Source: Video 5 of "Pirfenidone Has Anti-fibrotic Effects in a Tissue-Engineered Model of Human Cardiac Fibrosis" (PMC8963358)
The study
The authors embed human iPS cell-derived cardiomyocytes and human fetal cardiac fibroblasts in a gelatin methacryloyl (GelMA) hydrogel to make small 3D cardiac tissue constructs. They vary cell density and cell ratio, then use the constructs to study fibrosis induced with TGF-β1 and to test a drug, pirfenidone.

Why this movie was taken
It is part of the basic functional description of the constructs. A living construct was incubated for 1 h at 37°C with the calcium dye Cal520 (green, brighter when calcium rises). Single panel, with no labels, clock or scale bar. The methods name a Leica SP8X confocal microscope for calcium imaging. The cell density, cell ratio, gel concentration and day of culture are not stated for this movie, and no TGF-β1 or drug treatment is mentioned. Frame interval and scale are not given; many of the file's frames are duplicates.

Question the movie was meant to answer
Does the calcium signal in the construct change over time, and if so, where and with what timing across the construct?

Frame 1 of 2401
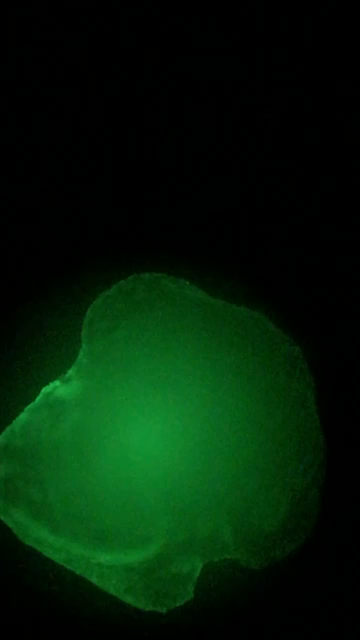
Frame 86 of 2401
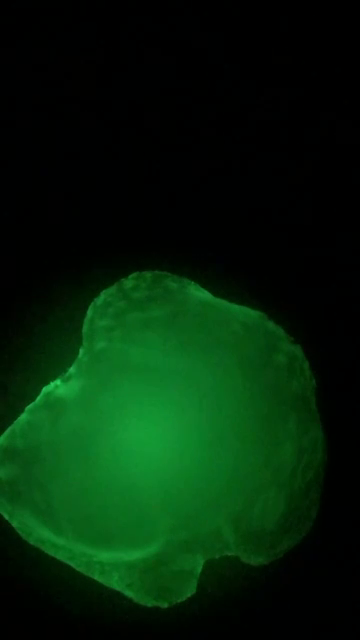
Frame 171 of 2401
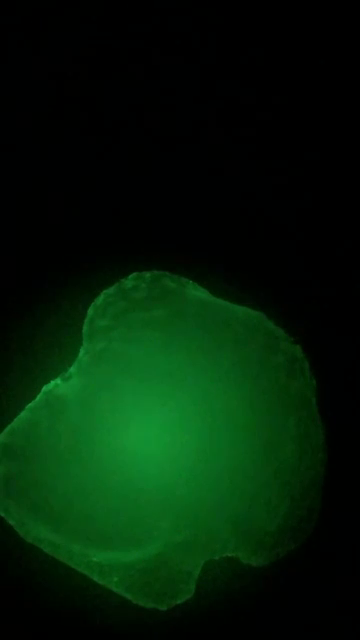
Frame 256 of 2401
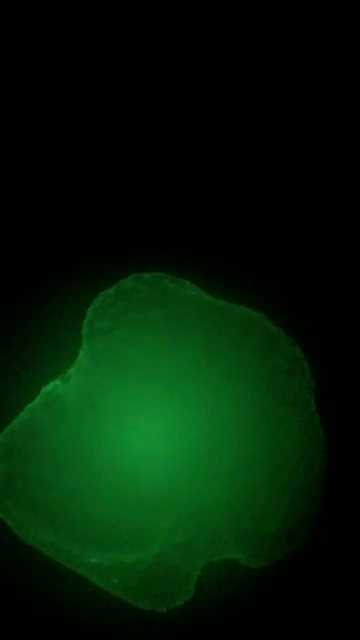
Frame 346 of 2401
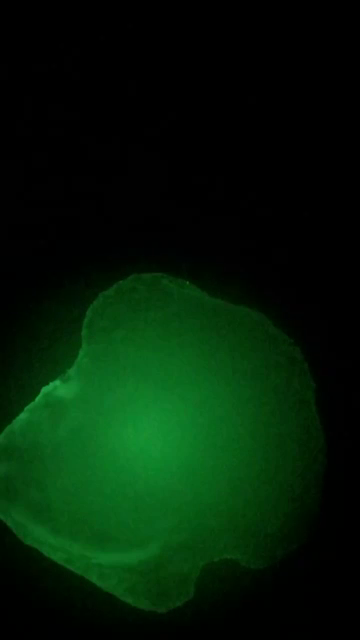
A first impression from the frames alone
The lobe fires last beside one of the first sites to fire, in every beat. Seen: the notch rises within about 5 frames of onset, the shoulder at about 25, and the bordering lobe at about 30-40, from its shoulder side. The order repeats in all seven transients followed to the lobe. Established: poor coupling or non-excitable cells and matrix can make conduction take a detour. Inference: a fixed line of poor coupling probably separates notch and lobe, so excitation goes around. The wave ends beside where it began, a loop geometry that could support re-entry if recovery were shorter or conduction slower. No re-entry is seen, and a deep route remains possible.

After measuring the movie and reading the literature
Upper heart-tissue region beats late, once independently early
In one lab-grown piece of human heart tissue described as beating in synchrony, the top lobe lights up with calcium last in all six complete beats, just beside tissue that fires among the first, and in one of the six the whole top region fired about 11 frames early, starting from a spot on its own rim.

The question was whether the upper lobe of this beating construct fires last beside tissue that fires first, and whether that means excitation goes around a line of poor coupling. Pacing, cutting, depth imaging and staining cannot be done on a movie, so cause is untested. There is one construct and six complete beats.

The order is real. Activity starts at the lower-left rim and notch, crosses the lower tissue to the right side, then reaches the shoulder and finally the lobe, in that gross order in five of six beats; the lobe is last in six of six. Relative to notch half-rise, 30% rise comes at -4 frames in the notch, +14 in the shoulder and +22 to +32 in the lobe. The notch-to-lobe step is 25-28 frames in five beats and 18.5 in one. Rises are abrupt and no frozen video blocks explain them. The last point is the lobe apex; the lobe rim next to the notch is about ten frames earlier.

The most useful evidence is the exception. In the beat at frame 1036 the upper region came 10.6 frames early by median, while lower and left tissue did not move (-0.2, 0.0); no other beat shifted by more than 0.8 there. The shoulder-lobe junction and apex were already 7-10 SD above baseline when the rest of the shoulder and the right rim were still flat (seen). The lobe still trailed the shoulder by 9 frames, as in six of six beats. So the lobe times with the shoulder and not with the notch.

This weakens the fixed detour. In the early beat the shoulder is level with or ahead of the right rim, its supposed source; in the usual beats it lights before the upper-right rim. A weakly coupled upper region, usually entrained, with an occasional rim focus, fits better, but this is inference.

Several results count against it. Only one beat of six is early. The middle also moved earlier (-3.3 frames, 31% of pixels by more than 5), so one faster conduction is possible. Direction along the shoulder in that beat is below the sampling interval, and the apex's main rise was still last. A deep route or fold is not excluded. Re-entry is not supported: the notch is at 72-89% of peak calcium when the lobe fires.

The source paper uses the movie only to illustrate coupling; Figures 1-4 and the supplement show no calcium timing. Block in engineered human tissue (PMC10215511) and shifting edge foci in monolayers (PMC9541716) are known, so this is a new case of known kinds. The next test is mapping raw frames over many beats, then pacing each side.

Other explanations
1. Fixed surface detour notch -> bottom -> right rim -> shoulder -> lobe (first reader). For: gross order in 5 of 6 beats. Against: in the usual beats the shoulder (+14) lights before the upper-right rim (+17 to 18), so no continuous front along the rim is seen; in 1 of 6 the shoulder is level with or ahead of the right rim. 20% as the full path; the last leg is supported.
2. Fold or depth layers, so notch and lobe adjoin only in projection. For: irregular outline, a bright arc at lower left that may be a fold, central haze. Against: no crease seen at the border after filtering, which is weak evidence at this resolution. 35%; compatible with the main reading.
3. Deep breakthrough at the shoulder. Fits the usual beats (the shoulder band rises almost at once). Fits the early beat less well, since it starts elsewhere. 45% for the usual beats.
4. One faster conduction into the upper region, perhaps through the middle, instead of a focus. For: the middle also moved earlier (-3.3) and the early site fires after the lower-left start. Against: the first upper signal is on the far rim. 35%.
5. Slow calcium rise in the lobe. Against: abrupt rise (76 to 91 to 99 in two 5-frame steps). 5%.
6. Motion or compression. Against: repeats in 6 of 6, abrupt, no frozen blocks. 3%.

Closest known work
PMC10215511 (opened by keyword): hiPSC-CM plus cardiac fibroblast collagen tissues. Low density (15 M/mL) showed non-uniform propagation with conduction block and rotation forming re-entry under point pacing; 50 M/mL gave smooth fronts. Same: regional block in human engineered tissue seen by calcium mapping. Differs: paced, collagen.
PMC9541716 (opened by keyword): murine ventricular monolayers; spontaneous activity starts at the edge and the site of origin switches often. Same: edge foci that change between beats. Differs: 2D, murine, electrodes.
Not opened, abstracts only: PMC3817246, PMC5874259, PMC4217357 on source-sink mismatch and structural non-uniformity as causes of slowing and block.
What is left as new: the combination in one unpaced GelMA construct of a repeated border delay (6 of 6) and one beat (1 of 6) in which only the upper side came early with a fixed internal lag. I found no paper with this, in ten limited keyword searches of titles and abstracts.

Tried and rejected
Encoder hold of dim regions. A dropped frame in the 1036 beat: lower and left regions did not move. Fixed timing in every beat. Lobe edge next to the notch as the last site: the apex is last. Half-rise at the shoulder was misleading because of a fast-then-slow rise, so 30% rise and maximum slope were used. My earlier claim that nothing outside the upper region changed was narrowed: the middle moved too. One rim point (309,408) gave an outlier of -14.5 in one beat and is not used. Videos 1-4 cannot test calcium order.

